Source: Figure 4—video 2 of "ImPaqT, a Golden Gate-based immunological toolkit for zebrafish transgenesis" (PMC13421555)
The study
The authors build a modular cloning kit for making Tol2 transgenes in zebrafish, with promoters for immune cells, fluorescent proteins and genetic tools such as Cre recombinase, and test constructs in living larvae.

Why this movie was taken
It is the control for a lineage-tracing test. The larva carries Tg(-3.5ubb:LOXP-EGFP-LOXP-mCherry), a ubiquitous-promoter reporter designed to switch from EGFP to mCherry if Cre removes the floxed EGFP. It did not receive the irg1:icre-p2A mTurquoise2 construct (infection-inducible macrophage promoter driving Cre and a cyan protein). Larvae were treated with PTU to reduce pigment and injected with LPS, which is used to activate the irg1 promoter; the related control images give injection at 2 days post fertilization. The channels are CFP (for mTurquoise2) and mCherry; the frames look blue-cyan and yellow, probably CFP and mCherry respectively, but no colour key is given. Single panel, confocal time-lapse over 48 h; no clock is printed and the frame interval is not stated. Scale bar 100 µm.

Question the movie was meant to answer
What CFP and mCherry signal, if any, is seen over time in an LPS-treated reporter larva without the Cre construct, and where?

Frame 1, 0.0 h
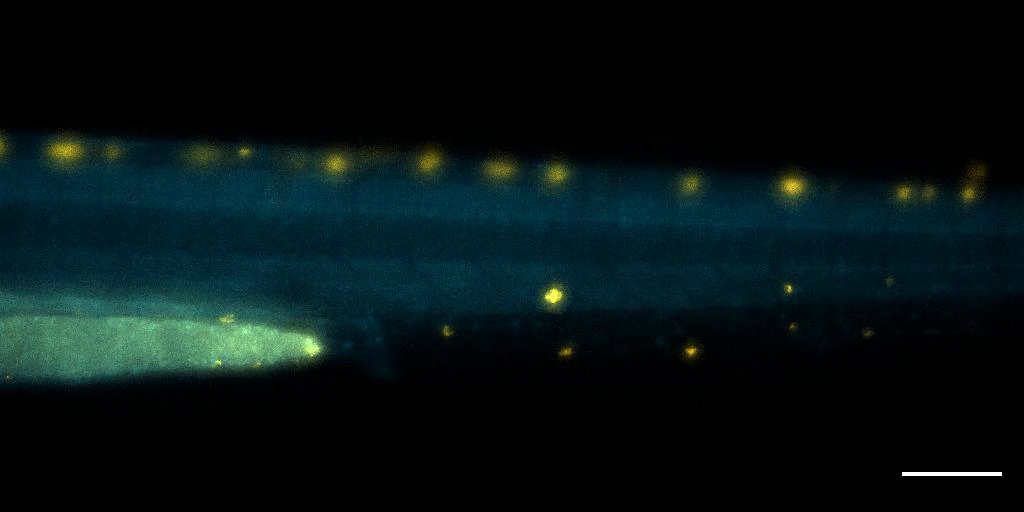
The system is the trunk and tail of a living zebrafish larva, with its head end toward the yolk extension, whose tapered tip lies near the future vent. Segmental muscle flanks the notochord, seen as a darker lengthwise band, and the caudal haematopoietic tissue, where larval macrophages are abundant, lies ventrally behind the yolk.

The ubiquitous ubb promoter should drive EGFP in most cells, with a stop before mCherry that only Cre can remove. In the full system, LPS would activate irg1 in macrophages, producing Cre and mTurquoise2, and recombined cells would keep mCherry permanently. This larva has no Cre construct, so it tests whether signal appears from inflammation, reporter leakiness or tissue background alone.

At the start, neither channel is empty. The yolk extension is strong in both apparent channels, as expected of autofluorescent, lipid-rich yolk. Muscle carries diffuse CFP-channel signal that cannot be mTurquoise2; it is probably autofluorescence or EGFP bleed-through. The probable mCherry signal is confined to discrete spots, spaced along the dorsal margin and scattered through the ventral tail. The dorsal row suggests pigment cells, perhaps iridophores, which PTU does not remove. The ventral spots could be pigment cells, autofluorescent phagocytes or rare leaky reporter cells; whether they move will help separate these.

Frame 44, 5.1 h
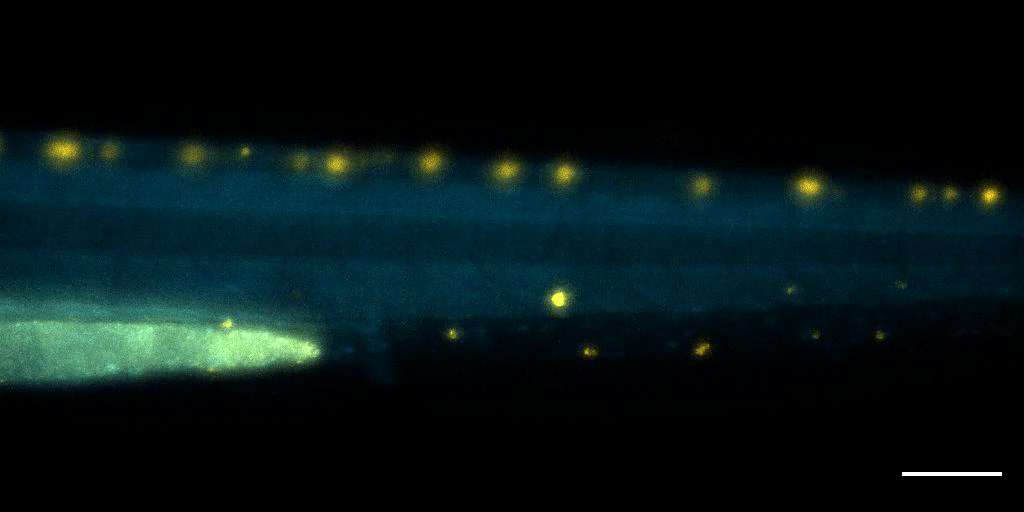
The tail appears to be growing while reporter output stays essentially unchanged: over about 5 h, neither new macrophage-shaped CFP-channel cells nor widespread mCherry appears. Dorsal signal-bearing cells keep their order but become more widely spaced, with tailward displacement rising from almost none above the yolk extension to about 20 µm near the end of the field, a stretch of 2.5 to 3%. This graded shift fits axial lengthening carrying resident cells along rather than coordinated migration. The row is already almost straight, so straightening within the image plane could add little.

A few cells also change on their own. Two ventral tail cells shift 10 to 15 µm more than their neighbours, and the cell above the yolk extension compacts from a flattened patch into a rounder spot. The paired dorsal signals farthest tailward converge into one. Activated macrophages often crawl micrometres per minute, so these slow shifts favour resident pigment cells, though slow or resting phagocytes remain possible. The largest signal change is in the yolk extension, whose probable mCherry-channel signal rises by roughly 40%, most likely autofluorescence. None of this requires Cre or new mCherry expression.

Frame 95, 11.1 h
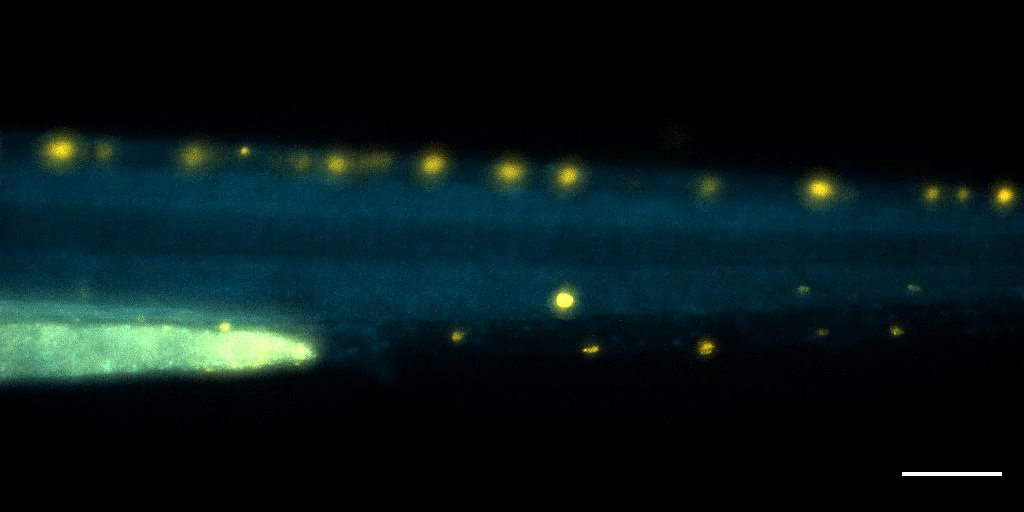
The tail keeps lengthening slowly, and resident cells brighten without any sign of a Cre-like switch. Dorsal signal-bearing cells hold their order, and their displacement again rises from near zero above the yolk extension to about 15 µm toward the tail end, roughly 2% stretch in 6 h. Every tracked ventral cell and most dorsal ones gain probable mCherry-channel signal, the ventral cells by about half in total. They gain it in place, which fits maturing pigment cells better than arriving phagocytes; slow reporter leak is not excluded.

The yolk extension becomes slightly slimmer and its tip recedes by a few micrometres, as expected if yolk is being consumed as the larva grows. Its stronger probable mCherry-channel signal most likely reflects changing autofluorescence.

Faint new spots emerge from about 7 to 9 h, two along the dorsal yolk border and a blurred one in the tissue above, and then stay in place. Ventral tail cells reshape but scarcely crawl: the last one in view keeps the dorsal pace, while its neighbour, which ran ahead earlier, now lags it by about 9 µm. No widespread mCherry or macrophage-like CFP-channel cells appear.

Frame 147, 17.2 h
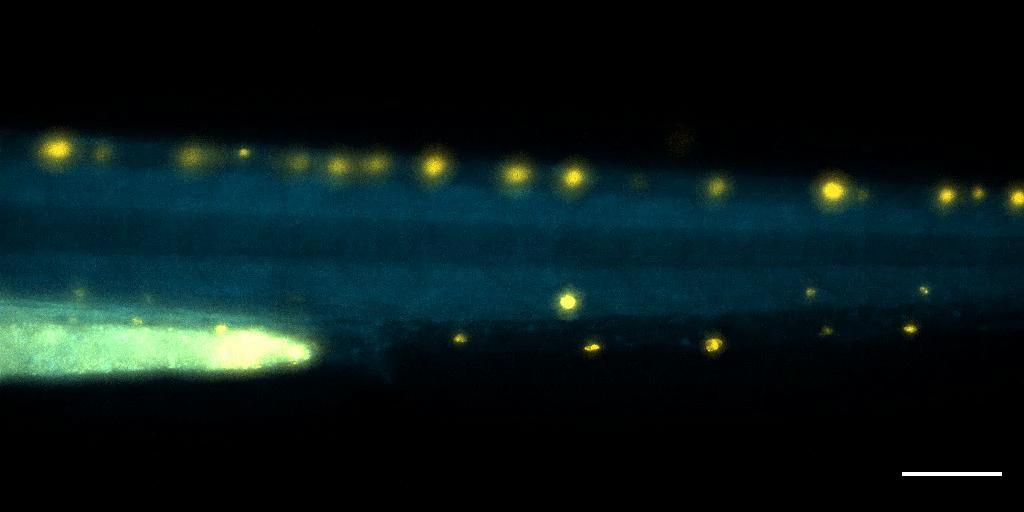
Axial growth and pigment-like maturation continue, while reporter output still shows no sign of Cre activity. Dorsal signal-bearing cells keep their order as tailward displacement rises to about 15 µm, again near 2% stretch in 6 h. This steady rate supports growth over straightening alone. The ventral row stretches by a similar 2 to 3%, so the two margins lengthen together, although about half of its cells lag the dorsal cells above them by several micrometres.

Resident cells keep gaining probable mCherry-channel signal, the ventral ones by about 40%. Several weak cells consolidate in place. The spots along and above the dorsal yolk border become clearer by about 14 h, another faint one emerges nearby, and a smeared dorsal signal condenses into a distinct spot. A new faint spot also appears farther tailward in the dorsal row, and a blurred one beyond the dorsal muscle, probably in the fin fold. Such gradual gains without crawling suggest maturing iridophores or other pigment cells, though slow reporter leak could look similar. One ventral cell spreads around 15 h and then compacts without leaving its site, so shape change alone does not identify a macrophage.

The yolk extension slims by only 1 to 2 µm more as its probable mCherry-channel signal rises, consistent with changing autofluorescence as yolk is consumed. No macrophage-like CFP-channel cells appear.

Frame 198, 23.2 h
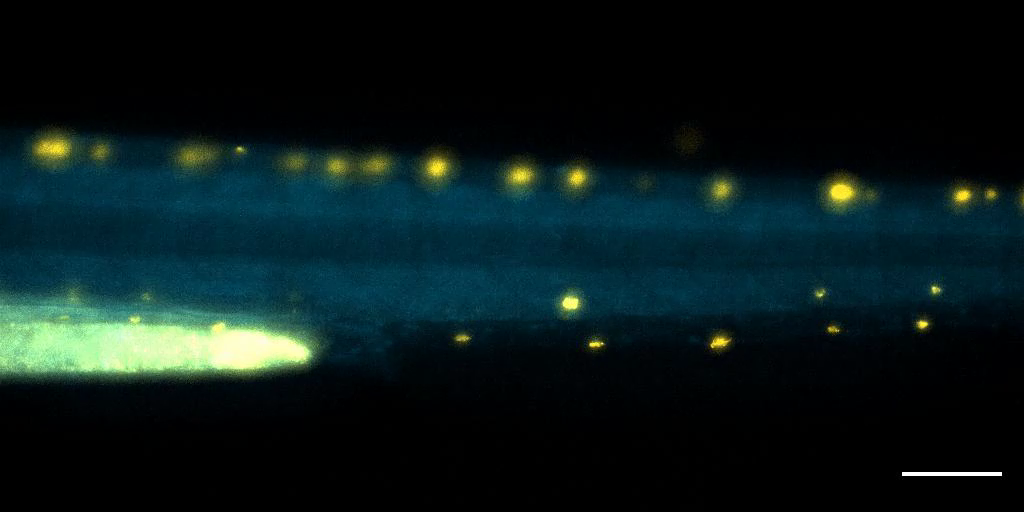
The tail continues to elongate while the reporter remains silent: no macrophage-like CFP-channel cell or widespread mCherry appears, now about a day into the recording. The elongation is uneven. Dorsal signal-bearing cells midway along the field barely separate, but those near its tailward end move up to 16 µm, stretching the local gap by about 7%. Cells above the yolk extension slip a few micrometres headward, probably because the whole body shifts slightly.

Most ventral tail cells keep pace with the dorsal cells above them, as expected if growth carries both margins. One ventral cell edges about 7 µm tailward by 20 h, then largely returns. Farther tailward, a weak ventral cell brightens abruptly from about 19 h, more than doubling its signal and spreading without leaving its site, and its neighbours strengthen more gradually. This fits pigment cells accumulating or rearranging their contents, although a stationary phagocyte or slow reporter leak remains possible.

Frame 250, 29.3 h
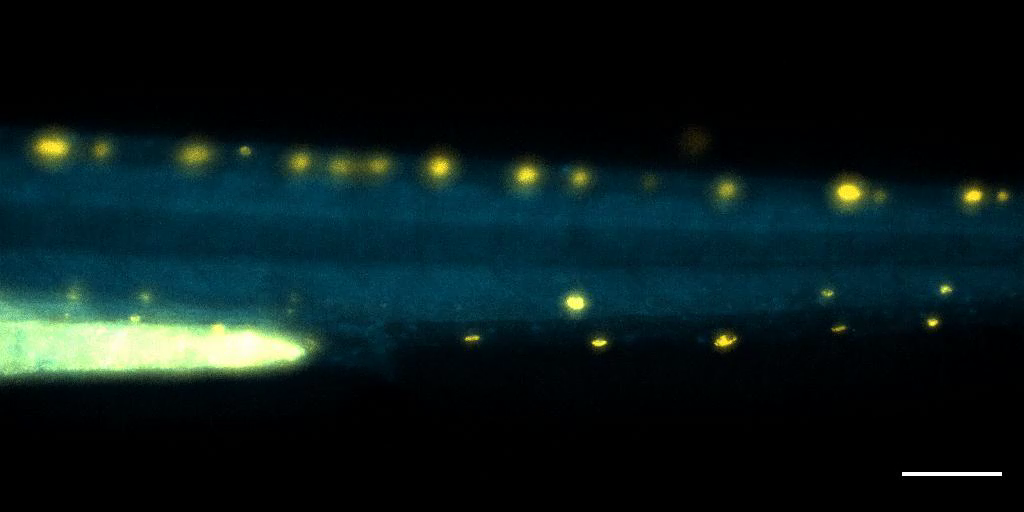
The tail keeps elongating, but more slowly, and the reporter still shows no Cre-like switch. Dorsal signal-bearing cells stay in order as tailward displacement rises from near zero above the yolk extension to about 12 µm, nearer 1% stretch over 6 h than the earlier 2%. Most ventral cells move with the dorsal cells above them, which supports growth carrying both margins. The resident cells' probable mCherry-channel signal, rising until now, levels off in both rows, as expected if most of these cells have nearly finished maturing.

The first ventral cell behind the yolk tip drifts about 7 µm by 27 h, twice its neighbours, then slows. Farther tailward, another ventral cell thins from a compact spot into a streak without leaving its site. Slow displacement and reshaping fit pigment cells adjusting within growing tissue, though a sluggish phagocyte is possible.

A blurred spot beyond the dorsal muscle, probably in the fin fold, strengthens. The yolk tip recedes by about 5 µm, with barely any further slimming, as its probable mCherry-channel autofluorescence rises. Faint CFP-channel specks in the ventral tail form no macrophage-like cells, and without the construct they cannot be mTurquoise2.

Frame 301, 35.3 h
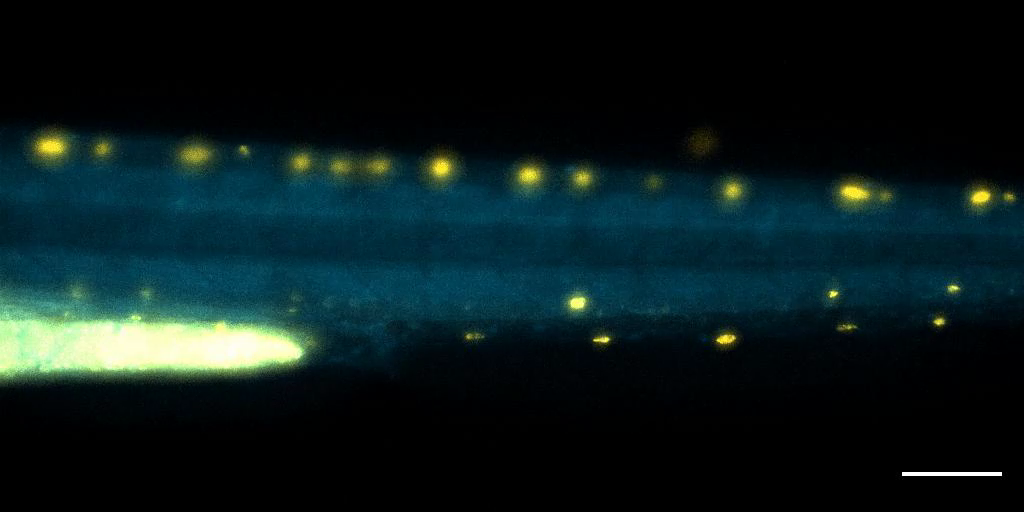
The tail is still growing slowly and the reporter stays unswitched: 35 h in, no bright macrophage-like CFP-channel cell or widespread mCherry has appeared. Displacement of the dorsal signal-bearing cells rises from zero above the yolk extension to about 7 µm tailward, close to 1% stretch, so the slower growth persists. Most ventral cells keep pace with it.

Individual resident cells mainly reshape. From about 34 h, a strong dorsal cell toward the tail end flattens from a round spot into an elongated one. The first ventral cell behind the yolk tip thins into a weaker, broken streak, and another farther tailward spreads similarly. In place, this fits pigment cells spreading or rearranging their reflective or pigmented contents, although slight tilting or focus change could contribute. The weak cells above the yolk neither crawl nor strengthen, suggesting their earlier gain has levelled off.

Granular CFP-channel signal along the ventral muscle border becomes clearer. From about 32 h one or two of its faint specks change place by 10 to 20 µm between successive images, while nearby tissue barely moves, so some of this signal probably belongs to motile cells. Without the construct it cannot be mTurquoise2; autofluorescence or EGFP bleed-through in a leukocyte is possible. The yolk tip recedes a few micrometres, while the extension keeps its thickness.

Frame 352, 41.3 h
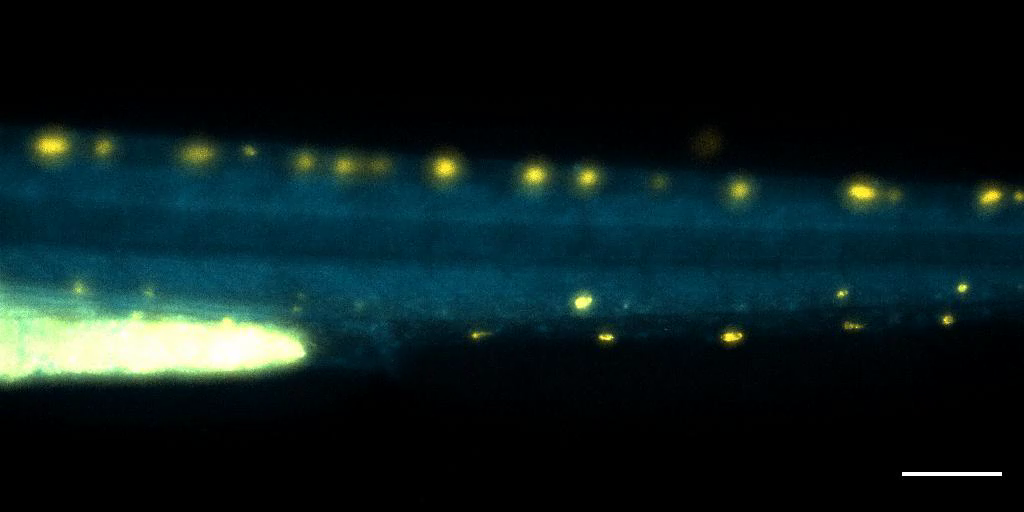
Slow axial growth continues and the reporter stays unswitched: by 41 h no bright macrophage-like CFP-channel cell or widespread mCherry has appeared. Dorsal signal-bearing cells keep their order as tailward displacement rises from zero above the yolk extension to about 10 µm near the tail end, again close to 1% stretch. Ventral probable-mCherry cells mostly keep pace, so resident cells still appear to be carried by growing tissue.

A faint CFP-channel cell is an exception. It crawls tailward along the ventral muscle border, covering roughly 70 µm from 36 h at about 12 µm per hour while nearby resident cells move less than 10 µm. Such independent migration suggests a leukocyte in or near the haematopoietic tissue, visible through autofluorescence or EGFP bleed-through, since mTurquoise2 is absent.

The first ventral cell behind the yolk tip partly reverses its earlier thinning, gathering its broken streak into a compact centre with a short tail. Such reversible, local reshaping fits a pigment cell redistributing its contents, although a sluggish phagocyte or slight tilting is possible. One member of the mid-trunk dorsal cluster weakens in place.

The yolk extension stops slimming and its ventral edge bulges outward by 3 to 4 µm. Consumption alone would not do this, so a slight body tilt or redistribution of yolk is more likely.

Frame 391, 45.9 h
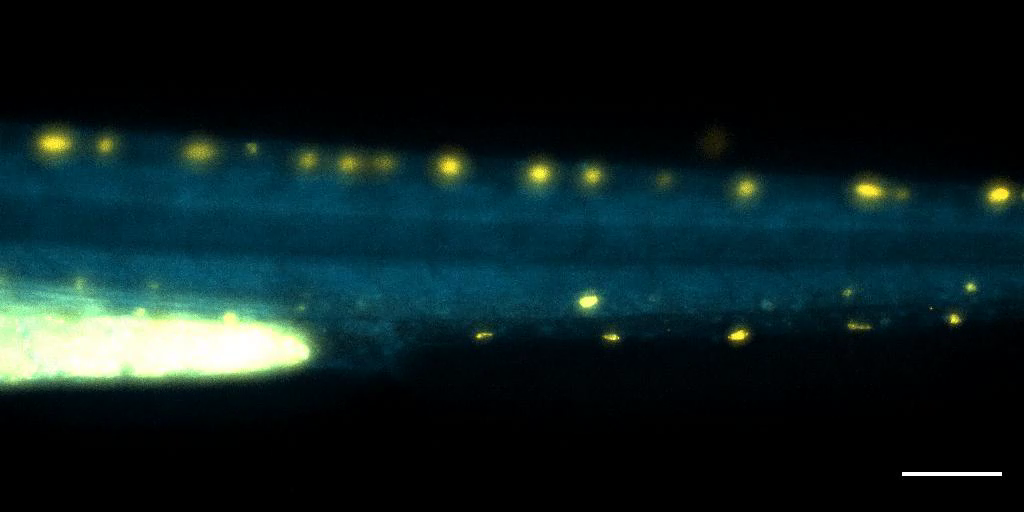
The tail continues its slow growth, and the reporter is still unswitched near 46 h, with no widespread mCherry or bright CFP-channel macrophages. Displacement of the dorsal signal-bearing cells rises from about 3 µm above the yolk extension to 9 µm near the tail end. The yolk tip moves about 5 µm tailward with the cells above it, so the whole trunk has probably shifted slightly, leaving under 1% stretch. Ventral probable-mCherry cells follow without independent crawling, further favouring resident pigment cells, and two weak ones near the tail end dim in place.

The faint CFP-channel cell crawling along the ventral muscle border advances about 25 µm more, then halts near 44 h and stays as a blurred spot. It cannot be mTurquoise2; an autofluorescent phagocyte or EGFP bleed-through from a leukocyte fits its crawl-and-stop behaviour. This control therefore contains motile background cells, but shows no sign of LPS alone switching the reporter.

The yolk extension thickens by 5 to 8 µm, mostly ventrally, probably through tilt or moving yolk rather than growth. A small notch becomes clear in its ventral surface from about 43 h and drifts some 6 µm tailward, about twice as far as the trunk above, perhaps a non-fluorescent cell sliding over the yolk or the surface remodelling.

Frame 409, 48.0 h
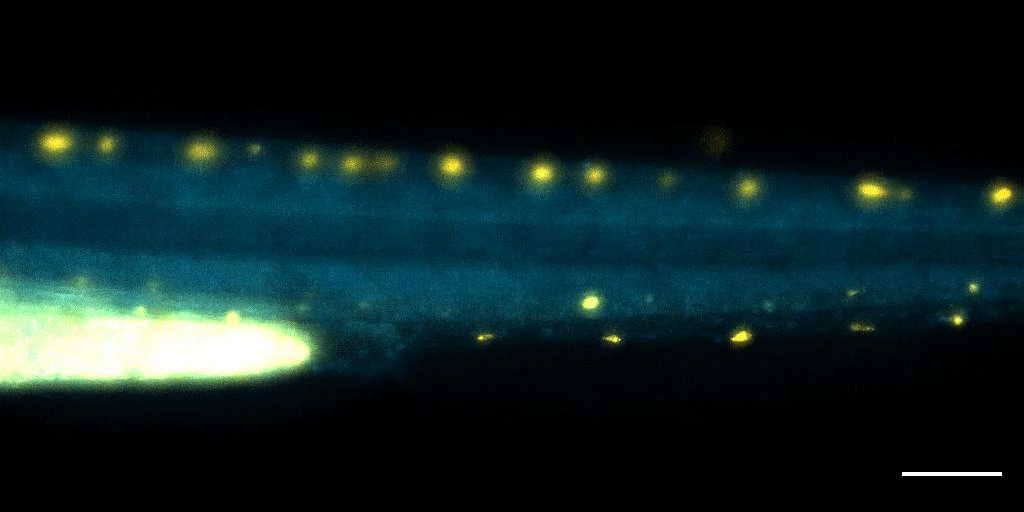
The control ends with the reporter still unswitched: after 48 h, LPS-treated tissue shows no widespread mCherry or bright macrophage-like CFP-channel cells. Background persists in yolk, muscle and sparse resident cells, so isolated spots in the full system would not by themselves prove Cre activity.

Growth is barely measurable over these 2 h. Dorsal signal-bearing cells shift about 3 µm tailward almost equally, mostly near the end, which suggests a small movement of the whole body. Ventral probable-mCherry cells keep their order without crawling. One near the tail end flattens in place, and the weak cells above the yolk dim and blur, perhaps through pigment rearrangement or slight focus change.

The faint CFP-channel cell that stopped on the ventral muscle border stays parked, while another faint speck near the tail end shifts about 15 µm within an hour before fading. Dim motile cells are therefore part of this larva's background, probably leukocytes seen by autofluorescence or EGFP bleed-through.

The notch on the yolk's ventral surface becomes slightly shallower and drifts about 5 µm further tailward, while nearby cells move about 2 µm. A non-fluorescent cell sliding over the yolk, or local remodelling of the yolk surface, still fits.

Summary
The ubb reporter should express EGFP until Cre excises the floxed cassette, then mCherry permanently. In the full system, LPS-activated irg1 would supply Cre and mTurquoise2 in macrophages. This larva lacks that construct, and over 48 h its tissues showed no Cre-like switch.

Muscle and yolk carried signal from the start, probably autofluorescence or EGFP bleed-through. The probable mCherry signal sat in sparse resident cells, most likely iridophores or other pigment cells. They kept their order and moved with the growing trunk. Dorsal cells separated by about 12% overall: roughly 4 to 5% by 11 h, another 5% by 29 h, and only 2% afterward. Their signal rose by more than half by 23 h, and that of the ventral cells more than doubled, then both levelled off.

Weak cells near the dorsal yolk border appeared from 7 to 9 h, became clearer by 14 h and dimmed near the end. Several ventral cells reshaped in place. The yolk extension slimmed by about 10 µm during the first day, then thickened again from about 38 h, while its signal rose strongly. From about 32 h, a few faint CFP-channel cells crawled along the ventral muscle border, one covering nearly 100 µm between 36 and 44 h before stopping.

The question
The movie largely answers this for one larva. Diffuse CFP-channel signal occupies muscle and yolk, with faint specks in the ventral tail, a few of them motile late on; none can be mTurquoise2. Probable mCherry-channel signal occupies the yolk, a dorsal row and scattered ventral cells, already present at 0 h. Neither widespread mCherry nor bright macrophage-like CFP cells appear at any time. The companion movie of a larva given the construct gives the contrast: about 10 to 20 bright CFP spots at once through most of the first day, some crawling hundreds of micrometres, and probable-mCherry ventral spots that change place between images. It also shows the dorsal row and the brightening yolk, so those are background common to both larvae. Stable positions argue against crawling macrophages as the source of this control's probable mCherry spots, but rare reporter leak cannot be excluded. The channel key is missing, EGFP is not shown separately, and neither reporter competence nor the LPS response is verified in this larva.

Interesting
1. The ventral tail narrows. Cells along the lower muscle border and those below them draw together, from about 56 to 36 µm some 250 µm behind the yolk tip and from 52 to 33 µm farther tailward, mostly within the first 29 h. The muscle above keeps its depth within a few micrometres, which argues against simple body roll. The caudal vein forms from the ventral capillaries of its plexus by 60 hpf (PMC8318303), so venous or haematopoietic remodelling is plausible but not seen here. Vessel and blood-stem-cell reporters in three dimensions, with and without LPS, would test it.

2. Axial growth slows gradually, from nearly 3% per 6 h at the start to about 1% or less after 29 h. The companion larva also slows after the first day. This could be normal development, dwindling yolk, or an effect of LPS, PTU or mounting, which both larvae share. Uninjected, PTU-free and freely swimming siblings would separate these.

3. Resident spots appear, brighten or consolidate in place, including in the dorsal row. By 4 dpf, iridophores sit in dorsal and ventral stripes at about one cell per somite (PMC6315511), much like these rows, so maturing iridophores are likely, but slow reporter leak is possible. Reflected-light imaging, emission spectra, a pnp4a reporter and reporter-negative siblings would distinguish them.

